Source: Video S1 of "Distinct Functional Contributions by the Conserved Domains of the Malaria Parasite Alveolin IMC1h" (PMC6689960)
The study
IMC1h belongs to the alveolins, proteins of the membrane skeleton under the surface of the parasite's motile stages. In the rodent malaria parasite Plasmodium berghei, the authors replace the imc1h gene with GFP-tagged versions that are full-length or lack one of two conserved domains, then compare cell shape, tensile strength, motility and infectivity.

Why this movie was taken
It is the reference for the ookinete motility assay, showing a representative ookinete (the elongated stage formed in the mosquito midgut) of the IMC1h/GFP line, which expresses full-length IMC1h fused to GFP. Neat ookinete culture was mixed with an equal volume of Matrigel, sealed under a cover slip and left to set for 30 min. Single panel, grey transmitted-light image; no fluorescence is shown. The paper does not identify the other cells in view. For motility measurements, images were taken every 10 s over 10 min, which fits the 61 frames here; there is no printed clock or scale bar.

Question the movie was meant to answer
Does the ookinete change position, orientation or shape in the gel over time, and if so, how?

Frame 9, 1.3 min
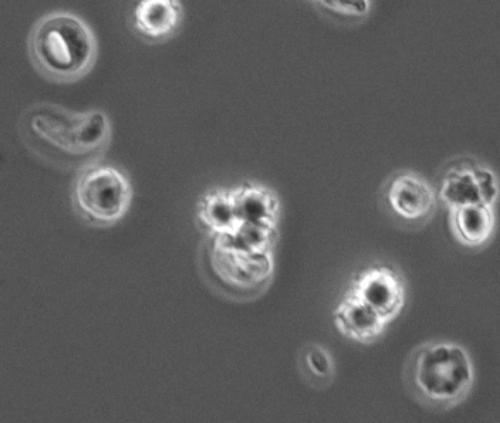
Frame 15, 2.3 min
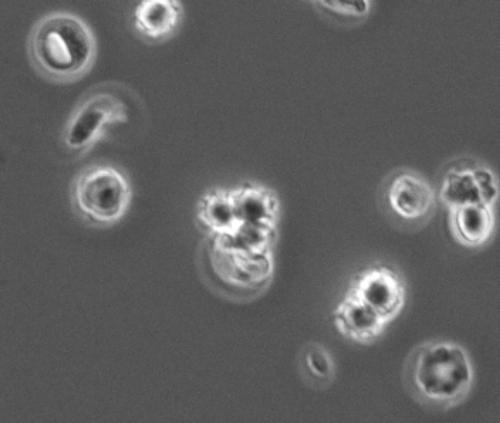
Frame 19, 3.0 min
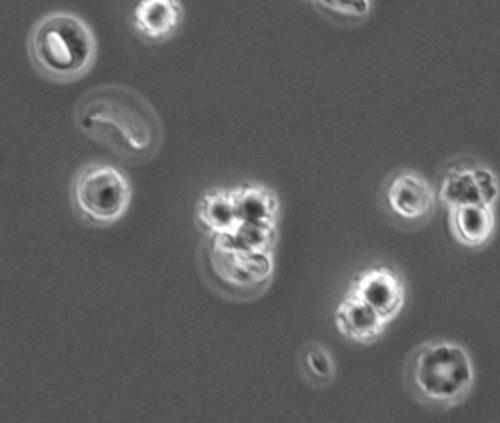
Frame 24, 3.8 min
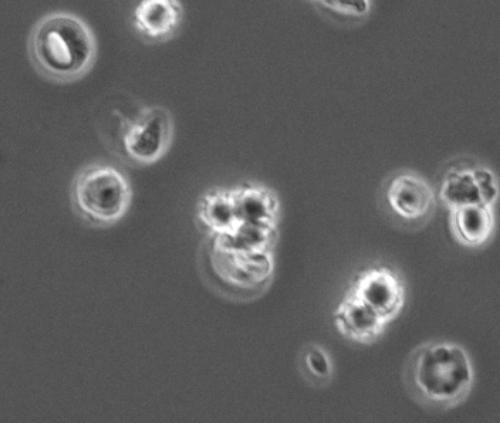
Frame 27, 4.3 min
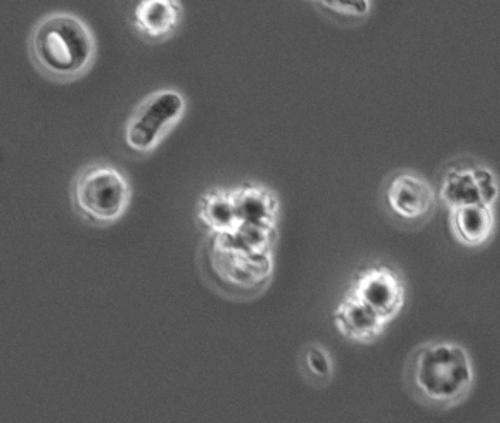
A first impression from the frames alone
Ookinete body is drawn through a few nearly fixed, evenly spaced turning points in the gel. The front turns at a spot in the gel, the bend then sits there, and the rear is the last part to leave it. One such spot holds from about 3.3 to 5.0 min (rounded front, then notch, then rear tip) and the next from about 5.3 to 7.3 min. A third lasts from about 7.8 to 9.0 min (bend of the crescent, then rear), and a probable earlier one from about 1.0 to 2.5 min. By eye the four lie almost on a line, spaced by roughly 0.7 of the visible contour length. The notes describe the rear following the track, but not recurring stations held for much of each turn. Established: gliding uses adhesins anchored to the substrate, and sporozoites are known to have discrete adhesion sites. Inference: these spots are either discrete grip sites or places where a no-slip helical track runs steeply in depth and so looks stationary in projection.

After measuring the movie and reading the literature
Regular turning points come from corkscrew gliding
In one malaria ookinete, a row of seemingly fixed spots in the gel is best explained by its known corkscrew track seen from the side, because the body takes about as long to pass other points on its path; whether it also grips the gel at those spots was not tested.

What cannot be settled comes first: this is one cell in a flat, transmitted-light movie. Depth, force and adhesion are not measured, and tips were traced once by hand.

An ookinete is a curved cell that glides through gel like a corkscrew. The first reader saw its body drawn through a row of evenly spaced, nearly fixed spots, and offered two explanations: grip points, or a helical track running steeply in depth.

The spots are visible. At 4 of 4 lower turns (the first only probable), the front and later the rear pass nearly the same place. Fitted spacing is 68 px against a 91 px body.

Evidence that they are special is weak. The rear retraces the front's path about 95 s later. Over 46 points on the path, time until the rear passes is 9.7 frames at lower turns, 9.8 at upper turns and 10.3 elsewhere. An automated outline gives 14.5, 13.7 and 14.6 frames of cover. The rear also lingers at the upper turns, which were not listed. So the 'hold' is mostly the time a body takes to pass any point. This test is limited: an injected strong speed change is plain at 2 of 4 phases and small at the other 2.

The turns look still because, seen from the side, the cell there moves largely in depth. A constant-speed helix predicts 6.4, 8.3 and 5.5 px per frame at top, middle and bottom; the rear gives 5.5, 8.2 and 5.0. End-on discs at 2 of 4 lower turns fit this.

Several results go against this reading. The front shows no matching slowdown. The helix fit misses by 12 px. Observed occupancy is more peaked than the model, and 3 of its peaks lie near listed turns. Fitted speed modulation is 0.23, so mild slowing remains possible, though strong stop-and-go is unlikely. Steady sliding through a grip would be invisible.

In the mutant movies, Video 2 has two broad occupancy peaks, not a row, and Video 3 could not be measured.

The source paper reports helical movement and plots it in Figure 2C; Figures 1 and 3 concern other experiments. Kan et al. measured ookinete helices in Matrigel. Stadler et al. showed true stationary attachment rings in Toxoplasma. I judge the projection explanation about 75% likely as sufficient for this cell, and grip sites about 15%. What remains new is small.

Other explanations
(a) Discrete grip sites at the turns, on top of the helix: about 15%. For: stationary attachment rings in Toxoplasma and cited stationary constrictions in ookinetes; occupancy peaks near 3 of 4 lower turns, two above the model; a fitted modulation of 0.23 against 0.06 in null injections. Against: no residence or mask-cover excess at lower turns, holds on both sides, no clear constriction seen at turns; a pale waist at f46-48 near (234,87) lies between turns and may be focus. Steady sliding through a grip leaves no dwell signature, so it is not excluded. (b) Strong once-per-turn stick-slip: about 5%, against injection at 0.8. (c) Gel pores or obstacles: about 5%; none seen. (d) Drift or repeated frames: excluded.

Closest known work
Nearest, PMC4286792 (Kan 2014; passages read): wild-type P. berghei ookinetes in Matrigel, 43 of 52 tracks helical, period 1.6 +/- 0.4 min, pitch 12.6 um, radius 2.2 um; a helix results from constant rotation plus translation. Same: the motion; fitted period here is 13.4 frames, 2.2 min. Differs: whole-cell tracks, no front/rear residence. PMC9839348 (Stadler 2022; passages read): Toxoplasma in gel passes through periodic constrictions fixed in the matrix, about one body length apart, with traction measured; cites stationary constrictions in ookinetes. Differs: constriction and force are shown there, neither here. PMC3402405 (Volkmann 2012; passages read): helical wild-type, straight IMC1h-KO. Left as new: only the front-to-rear lag and flat residence in one cell, both expected of a body following its own track.

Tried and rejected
Occupancy peaks as proof of stations: smooth helix also gives peaks, though weaker ones at two places. Once- and twice-per-turn speed modulation: 1.1% and 0.06% gain. Residence and mask-cover excess at lower turns: none, with limited power. Constriction at turns: none clear. Row in mutants: two broad peaks in Video 2; Video 3 mask failed. Front-speed dip: not found.

